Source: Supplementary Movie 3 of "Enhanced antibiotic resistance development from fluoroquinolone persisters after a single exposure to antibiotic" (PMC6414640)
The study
The authors treat stationary-phase Escherichia coli with the fluoroquinolone antibiotic ofloxacin (OFL, 5 μg/mL, 5 h), remove the drug, and film single cells on fresh medium. They ask how the cells behave after treatment and whether the SOS DNA-damage response is involved.

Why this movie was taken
It is the untreated control for the OFL movies. Wild-type MG1655 cells from a stationary-phase culture (20 h in M9 glucose), not given OFL, are on LB agar with kanamycin, which keeps the plasmid. The plasmid carries PrecA-gfp: GFP made from the recA promoter, a reporter of the SOS response and DNA damage. Phase contrast and GFP images were taken every 12 min; the file has 20 frames. The first and last frames show one grey phase-contrast panel, with cells dark on a lighter background; whether GFP is overlaid in this file is unsure. No clock or scale bar is visible in those frames.

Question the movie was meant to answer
Without antibiotic treatment, how do cell length, division and the PrecA-gfp signal behave over time on fresh medium?

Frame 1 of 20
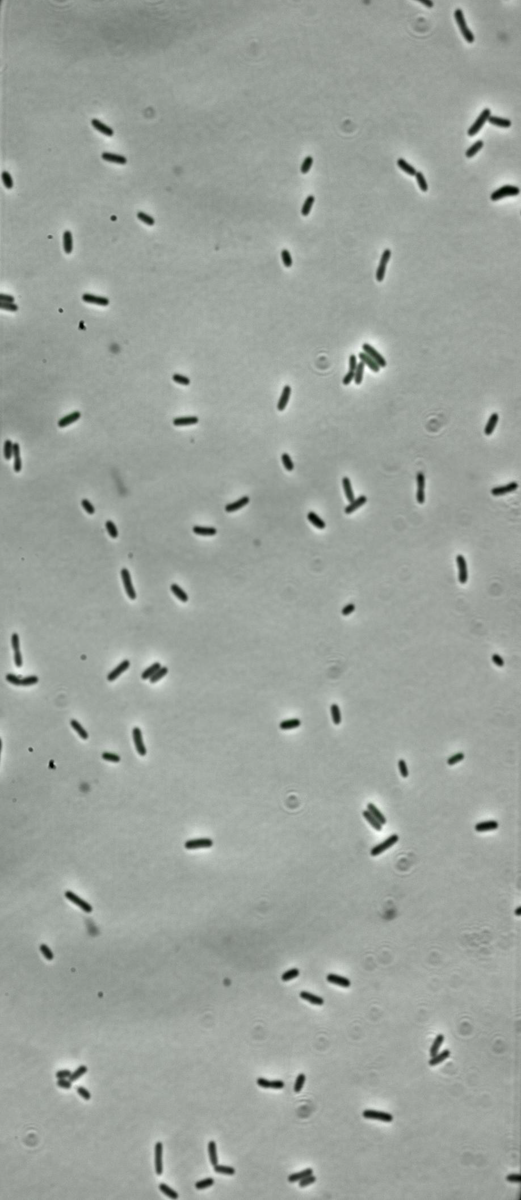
These E. coli have just moved from starvation to plenty: after 20 h in M9 glucose they sit on LB agar, where they must rebuild ribosomes, restart chromosome replication and resume division. In stationary phase, E. coli is known to finish replication rounds and divide without much growth, which leaves short cells with few chromosomes. That fits this frame, where most cells are short, stubby rods, scattered singly or in twos and threes, with no microcolonies yet. A minority are roughly twice as long, so the population is not uniform; some of these may be unseparated sisters. The cells are evenly phase-dark, which suggests intact, dense cytoplasm, though it cannot show which will grow.

The plasmid reports on recA. Normally LexA represses this promoter; when DNA damage exposes single-stranded DNA, RecA filaments form on it and trigger LexA self-cleavage, raising transcription. The promoter also leaks without damage, and GFP is stable, so faint signal need not mean SOS. A few cells carry a slight GFP-like tint, suggesting the reporter is overlaid; it is weak and varies between cells, probably basal expression or plasmid copy differences.

Without ofloxacin to trap gyrase on DNA, the test is whether elongation stays coupled to division and the reporter stays low.

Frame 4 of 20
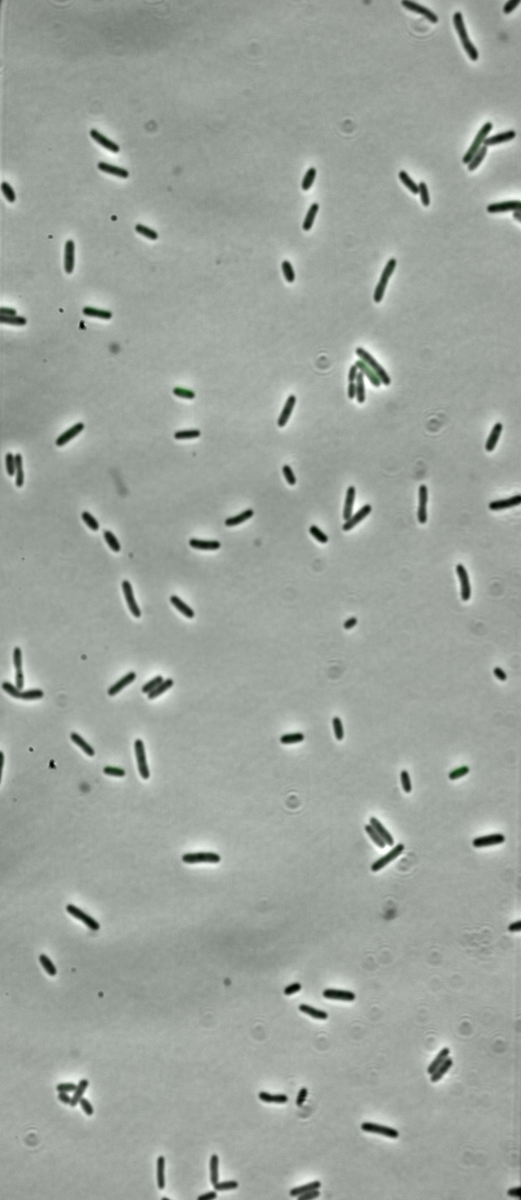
The population is leaving lag: over about 36 min most rods lengthen while keeping roughly the same width, typically by about a quarter, and I see no clear division. Growth accelerates slightly late in the interval, and several rods gain roughly a third or more in length. That is still slower than the doubling every 20-odd minutes known for E. coli in warm LB, so ribosome and envelope synthesis are probably still ramping up. Elongation before division is expected here: small stationary cells must add mass and complete new replication rounds before FtsZ-driven septation, so this is not yet SOS filamentation.

Exit is uneven. Some of the shortest cells have barely changed, which could mean long lag or loss of viability.

PrecA-gfp rises across much of the population: the mean signal over cells increases about 2.6-fold and nearly half of the rods brighten, so renewed protein synthesis from a leaky promoter is the simplest reading. A few short cells rise far more. The two brightest lengthen about as much as the typical rod, so slow dilution does not explain them; spontaneous DNA damage or high plasmid copy number could.

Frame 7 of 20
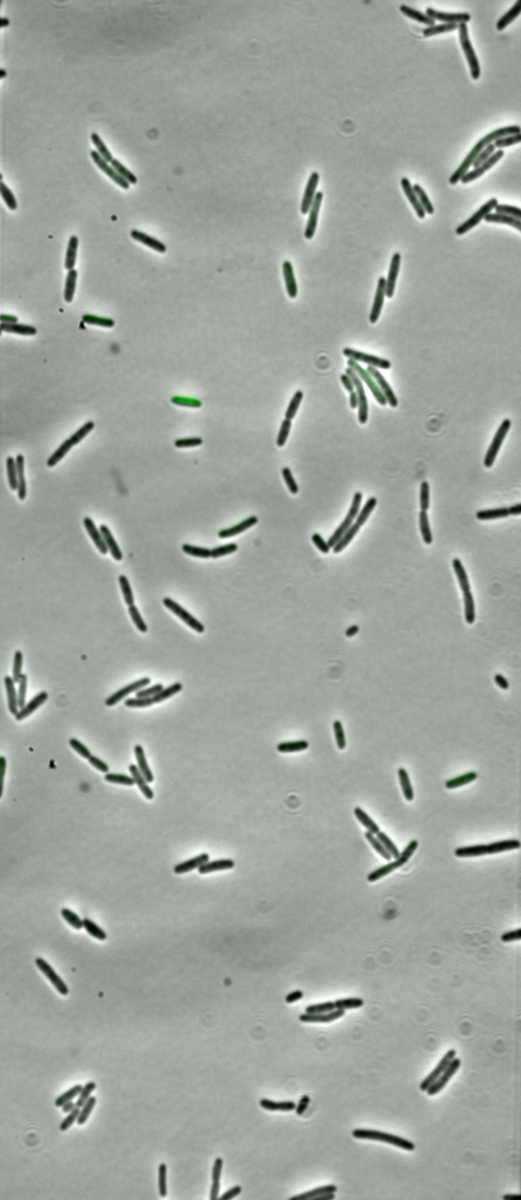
The population has reached its first divisions, about an hour after plating. The earliest is complete at about 48 min, in a rod of one small cluster; a few long rods pinch at midcell by 60 min and many more by 72 min, and some daughters already slide alongside each other as they elongate against the agar. A midcell pinch fits FtsZ-driven septation, normally placed there by the Min system and nucleoid occlusion, after enough mass is made and chromosomes have separated. This supports the earlier view that the initial lengthening was regrowth, not SOS filamentation.

Timing follows starting size: many cells that began short have lengthened by roughly half without dividing, probably because they have more mass to add. A few long rods remain undivided, which may simply be delay. The tiniest cells have hardly grown.

PrecA-gfp keeps rising in many cells and levels off between 60 and 72 min, about four times the starting mean. It is strongest in one short cell, which lengthens by about a third and does not divide; another bright cell lengthens by half, also undivided. That fits SOS, where SulA blocks FtsZ, but also delay or high plasmid copy. Across the undivided rods, brightness does not predict elongation, and most dividing cells stay dim, so recovery does not require strong recA induction.

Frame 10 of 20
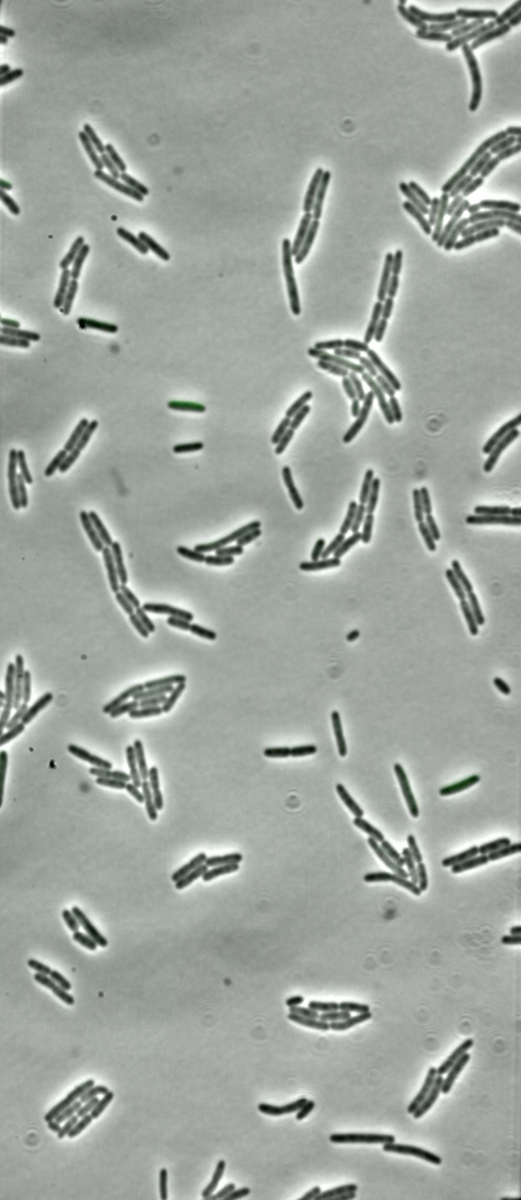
The growing lineages have moved from first division into repeated cycles. Sisters separated at about 72 min slide side by side, elongate and divide again, many by 108 min, giving compact groups of four or more. Division every 24-36 min in the lineages I can follow, without filaments building up, indicates that growth, chromosome segregation and septation are coupled. The long rods still undivided earlier have mostly split, so they were delayed. Growing cells also look paler than the late starters, probably because their cytoplasm is less dense.

Late starters are catching up: several short rods lengthen by half or more, one roughly doubling without a clear septum, while another pinches at midcell. Of the two tiniest cells, one begins to lengthen slowly and the other stays inert, perhaps dormant or dead.

PrecA-gfp fades in dividing groups, as expected if stable GFP is diluted faster than it is made. The brightest cell loses more than 60% of its signal while lengthening by only about a fifth, so growth dilution accounts for a minority of the loss; bleaching, GFP loss or reduced synthesis must contribute. The other bright cell keeps its total signal while lengthening by about a third, so display scaling alone is not the cause. Both remain undivided at about twice their starting length or more, elongating rather than arrested.

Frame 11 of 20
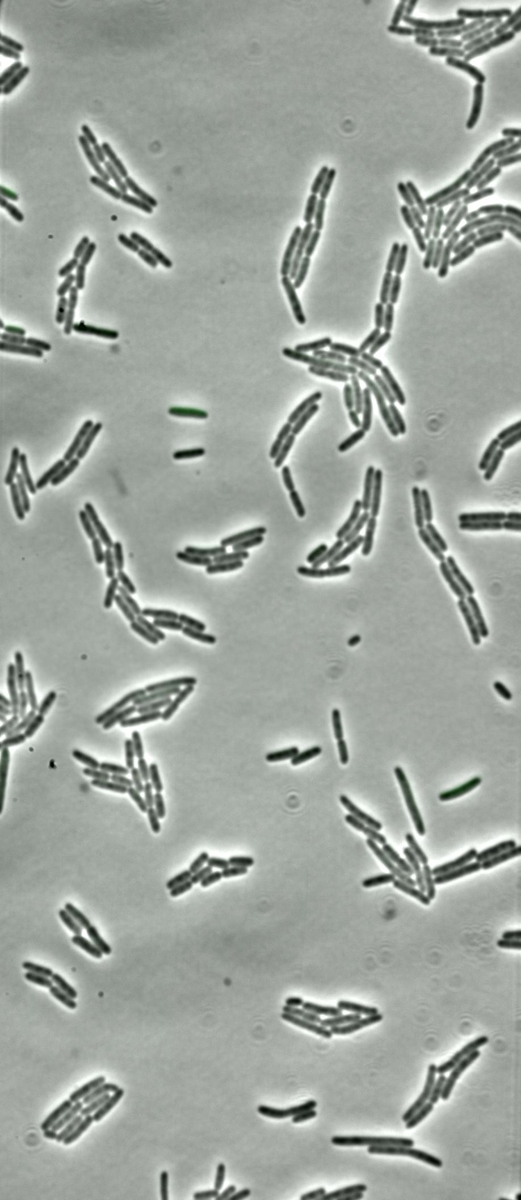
The growing lineages pass through another round of division at about 120 min, and close relatives stay nearly in step. In one double file, the strand that still held long cells has now pinched to match its already divided neighbour, so the two differ by roughly one 12-min frame, as expected if they inherited similar size and replication state. New sisters kink at the fresh septum and slide alongside each other. Where the file's lower end meets another group, its end cells bend, probably because elongation pushes them against an obstacle.

Late starters join in: the long single rod beside one group splits, one shorter rod divides, and another now pinches at midcell. The long single rod was among the brighter reporter cells at about 72 min, so moderate PrecA-gfp did not prevent its division. A few rods, including one inside a crowded group, lengthen without a clear septum. One interval cannot separate delay from a division block.

PrecA-gfp stays faint in dividing lineages. The two brightest isolated cells lengthen by only 5-7%, yet each has more than doubled since plating without a visible septum. They therefore resemble delayed or blocked division with slowing growth, not dormancy, and SOS is only one possible cause. One tiny cell keeps lengthening slowly; the other remains inert.

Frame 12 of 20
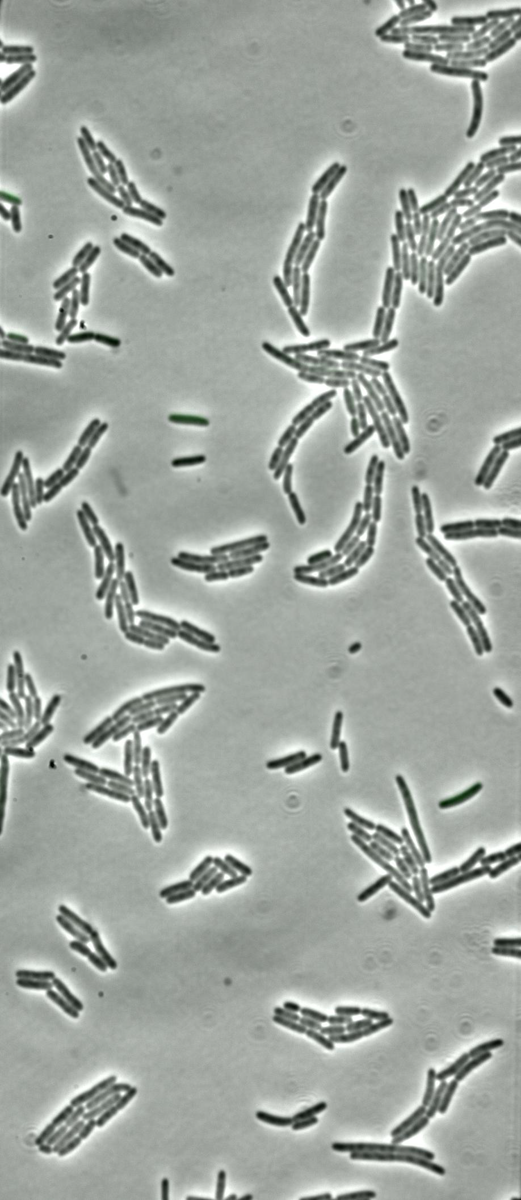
The growing lineages spend this interval elongating, splitting and rearranging, with some again nearly in step: most inner cells of the lens-shaped group divide together, and it lengthens until it meets the group below. Elsewhere sisters joined end to end swing apart and lie side by side. Once the septum is cut, continued elongation against the agar and neighbours probably buckles the weak junction, and adhesion along the flanks may then hold the cells in rows.

Late starters keep arriving: a dark, long-undivided rod now kinks and splits at midcell. It was one of the three brightest isolated PrecA-gfp cells at about 72 min, so a high reporter signal does not commit a cell to arrest. By contrast, the long rod near a bright cell grows by roughly a quarter without a clear septum and is now more than twice the length of its neighbours. A division block is more plausible there, yet PrecA-gfp stays dim, so strong SOS is not evident.

The two brightest undivided cells lengthen by only 3-5%, and a faintly tinted short cell within a group grows slightly without dividing. Elongation is thus slowing in the brightest cells, but the reporter is an unreliable guide to which cells divide.

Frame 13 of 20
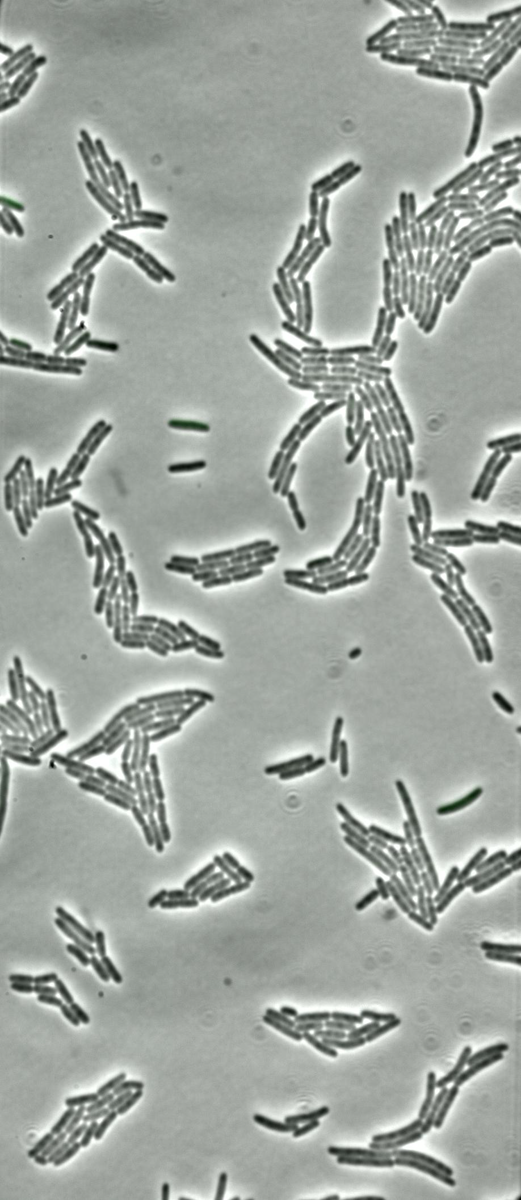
The growing lineages are now pushing into one another. The central group reaches the arc below it and the column above, and several neighbouring groups touch for the first time, so some clusters now mix descendants of different founders. Contacting cells line up in parallel rows, as expected when elongating rods press together on a surface; the movement is probably growth-driven rather than swimming.

Division keeps pace: the two long parallel rods near the bottom now form four cells, with the end pairs splaying apart. In the trailing chain beside the central group, the end cell has pinched in two while its neighbour slides alongside the arc.

The long projecting rod that I suspected of a division block now appears split, which favours delay; crowding makes its septum uncertain.

The two bright PrecA-gfp cells add only 2-5% in length, but they now measure about 2.4 and 2.9 times their starting length and still show no septum, so they grew substantially before slowing. Of the tiniest cells, one lengthens by about a tenth and the other does not change. Growing lineages remain dim, so continued proliferation shows no sign of strong SOS induction.

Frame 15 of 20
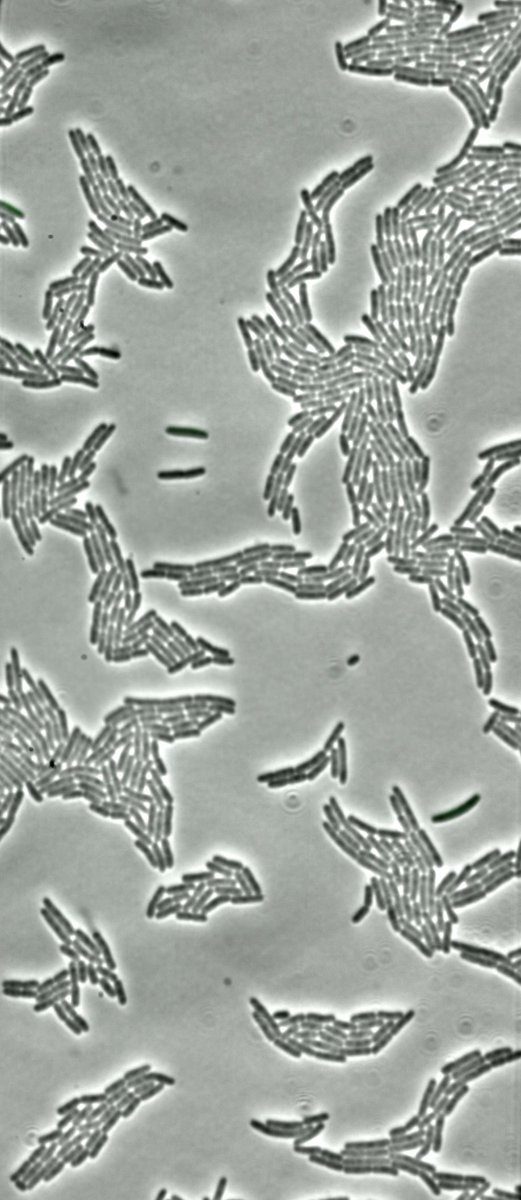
The growing lineages are merging into continuous sheets, and crowding now shapes them more than ancestry does. The central colony joins the column above and the arc below, while a separate raft meets the arc's free end. Cells keep elongating and dividing inside the contact zones, so the once-straight rows bend and break into patches of differently oriented rods, and the triangular gap in another colony largely closes. Growth pressure against neighbours and agar friction probably causes this. Interior cells still divide, so nutrients do not yet seem limiting there; their paleness is partly a phase-contrast effect of crowding.

Of the two isolated parallel rods, the dim one speeds up, lengthening by roughly a quarter, and by 168 min it shows a constriction and slight kink near midcell. It had gained about half its starting length over the previous 144 min, most of it recently, so this is very slow exit from lag rather than death. Its bright PrecA-gfp neighbour has almost stopped growing and the other bright isolated cell adds about 7%; neither divides. A third bright cell, partly outside the view, also shows no septum while the dim cells beside it divide. These few cells link persistent reporter signal to delayed or blocked division, but other bright cells have divided, and the cause is not shown. The tiniest cell remains inert, and the proliferating sheets stay dim, without filaments accumulating.

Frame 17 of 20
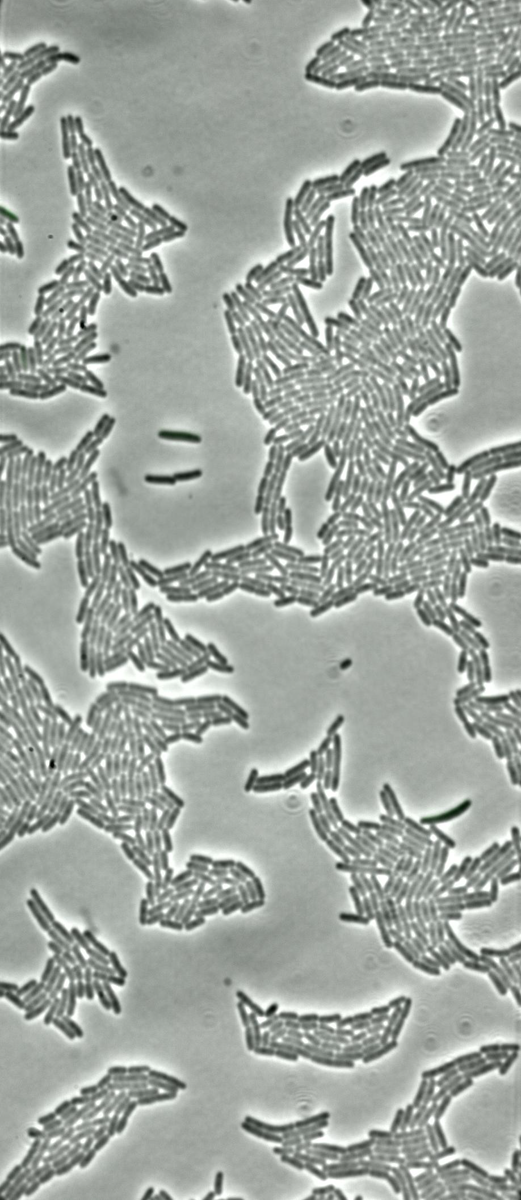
The growing lineages fill the remaining gaps, and the arrested cells become passive objects that they push around. The central colony's trailing arm elongates until it meets the raft below, enclosing a bare pocket. Cells along the opposite flank buckle outward, then reach the neighbouring group. The once-parallel column breaks into short patches of differently oriented rods, probably because cells divide and lengthen with little room to slide. Many interior cells look shorter, which fits recent divisions. Expansion continues but slows: the lens-shaped group at the bottom now needs about an hour to double its area, against roughly 40 min earlier, which could reflect nutrient limitation, smaller cells or tighter packing.

The dim rod of the isolated pair completes its midcell split by about 180 min, and at 192 min its daughters are already offset at the break. This supports the long-lag reading: three hours without division did not mean death.

Its bright PrecA-gfp neighbour stays unchanged. The other bright cell gains little length and does not divide, although a colony now touches it. A short, dark cell at the edge of the lens-shaped group is rotated without growing, probably by its neighbours. The sheets remain dim and free of obvious filaments.

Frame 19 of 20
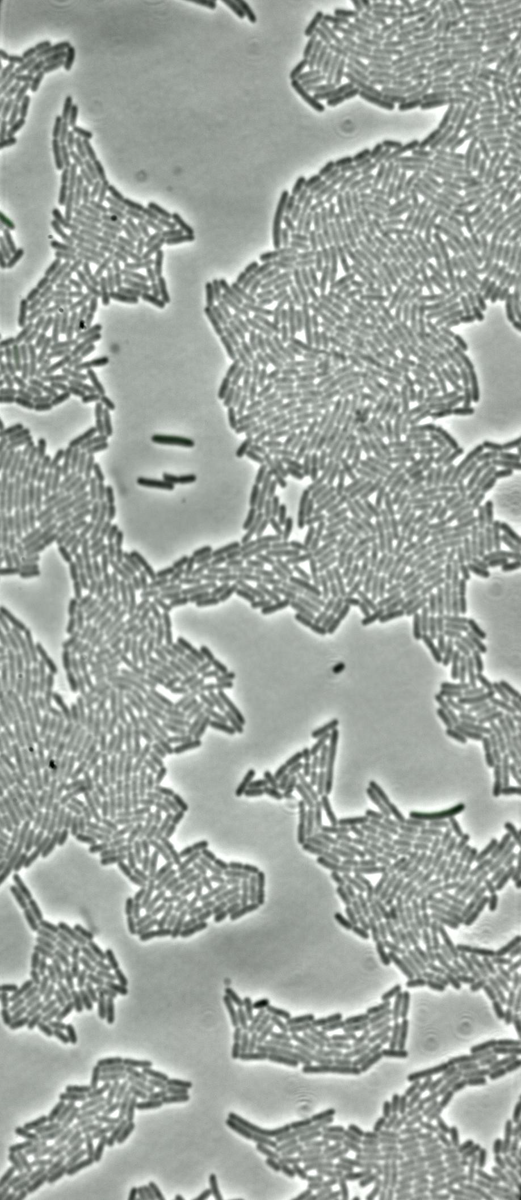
The proliferating lineages are now turning their merged colonies into nearly gapless sheets. Cells on both sides of the channel in the central colony elongate and divide into it, narrowing it within 12 min and sealing it by the next frame, while the enclosed pocket below shrinks. Beside it, two rafts fuse into one colony. Growth goes on, but the colonies spread more slowly than before, so nutrients may be starting to limit or pressure may be packing the cells; the sheets show neither filaments nor strong PrecA-gfp. A small dark patch inside the central sheet could be cells starting to overlap under pressure, but one frame cannot establish this.

The daughters of the dim isolated rod slide partly side by side, and one of them already has a septum of its own at 216 min, about 36 min after the sisters separated. The lineage is therefore viable and now cycling almost as fast as its neighbours did, although its first division came more than two hours after the earliest cells'.

Its bright PrecA-gfp neighbour still does not divide. The other bright cell straightens and turns flush with the advancing colony edge, probably pushed there, without clear lengthening. The tiniest isolated cell stays inert. Arrest persists, but its cause remains unresolved.

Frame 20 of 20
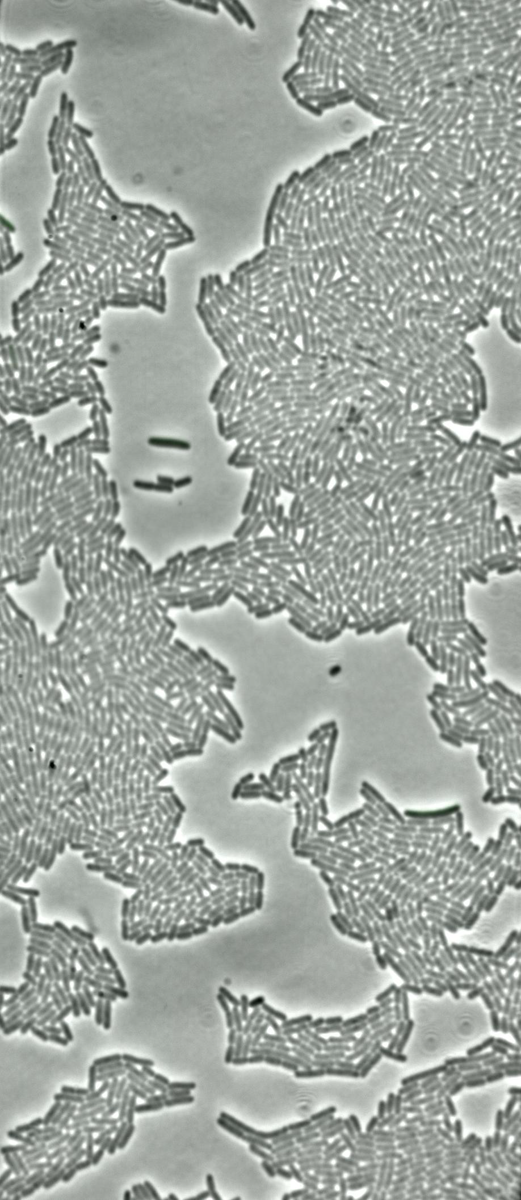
The proliferating sheets keep growing and are probably beginning to leave the single layer. The dark patch inside the central colony enlarges, and new ones appear along its internal seam and in the colony above. This strengthens the overlap reading: in other E. coli microcolonies under agarose, mechanical forces between cells and gel drive a switch from flat to three-dimensional growth (PMC4208374). Local death or denser cells could also look dark. Meanwhile the notch between the two upper sheets zips further shut, and two sheets on the opposite side close around a bare pocket.

The late-starting rod has become four cells: one daughter's halves have come apart, and the other daughter now has a midcell septum. The bright PrecA-gfp cells show no clear lengthening or division, and the tiniest cell stays inert.

After about 228 min, untreated recovery is thus uneven lag, then elongation coupled to division, with a modest reporter rise that peaked at about 60-72 min and no accumulating filaments. A few bright cells more than doubled in length without dividing and then stopped; others that had been bright divided. Damage is possible, but bright recA-gfp cells also occur in a recA-defective strain (PMC2994835), so brightness alone does not prove SOS.

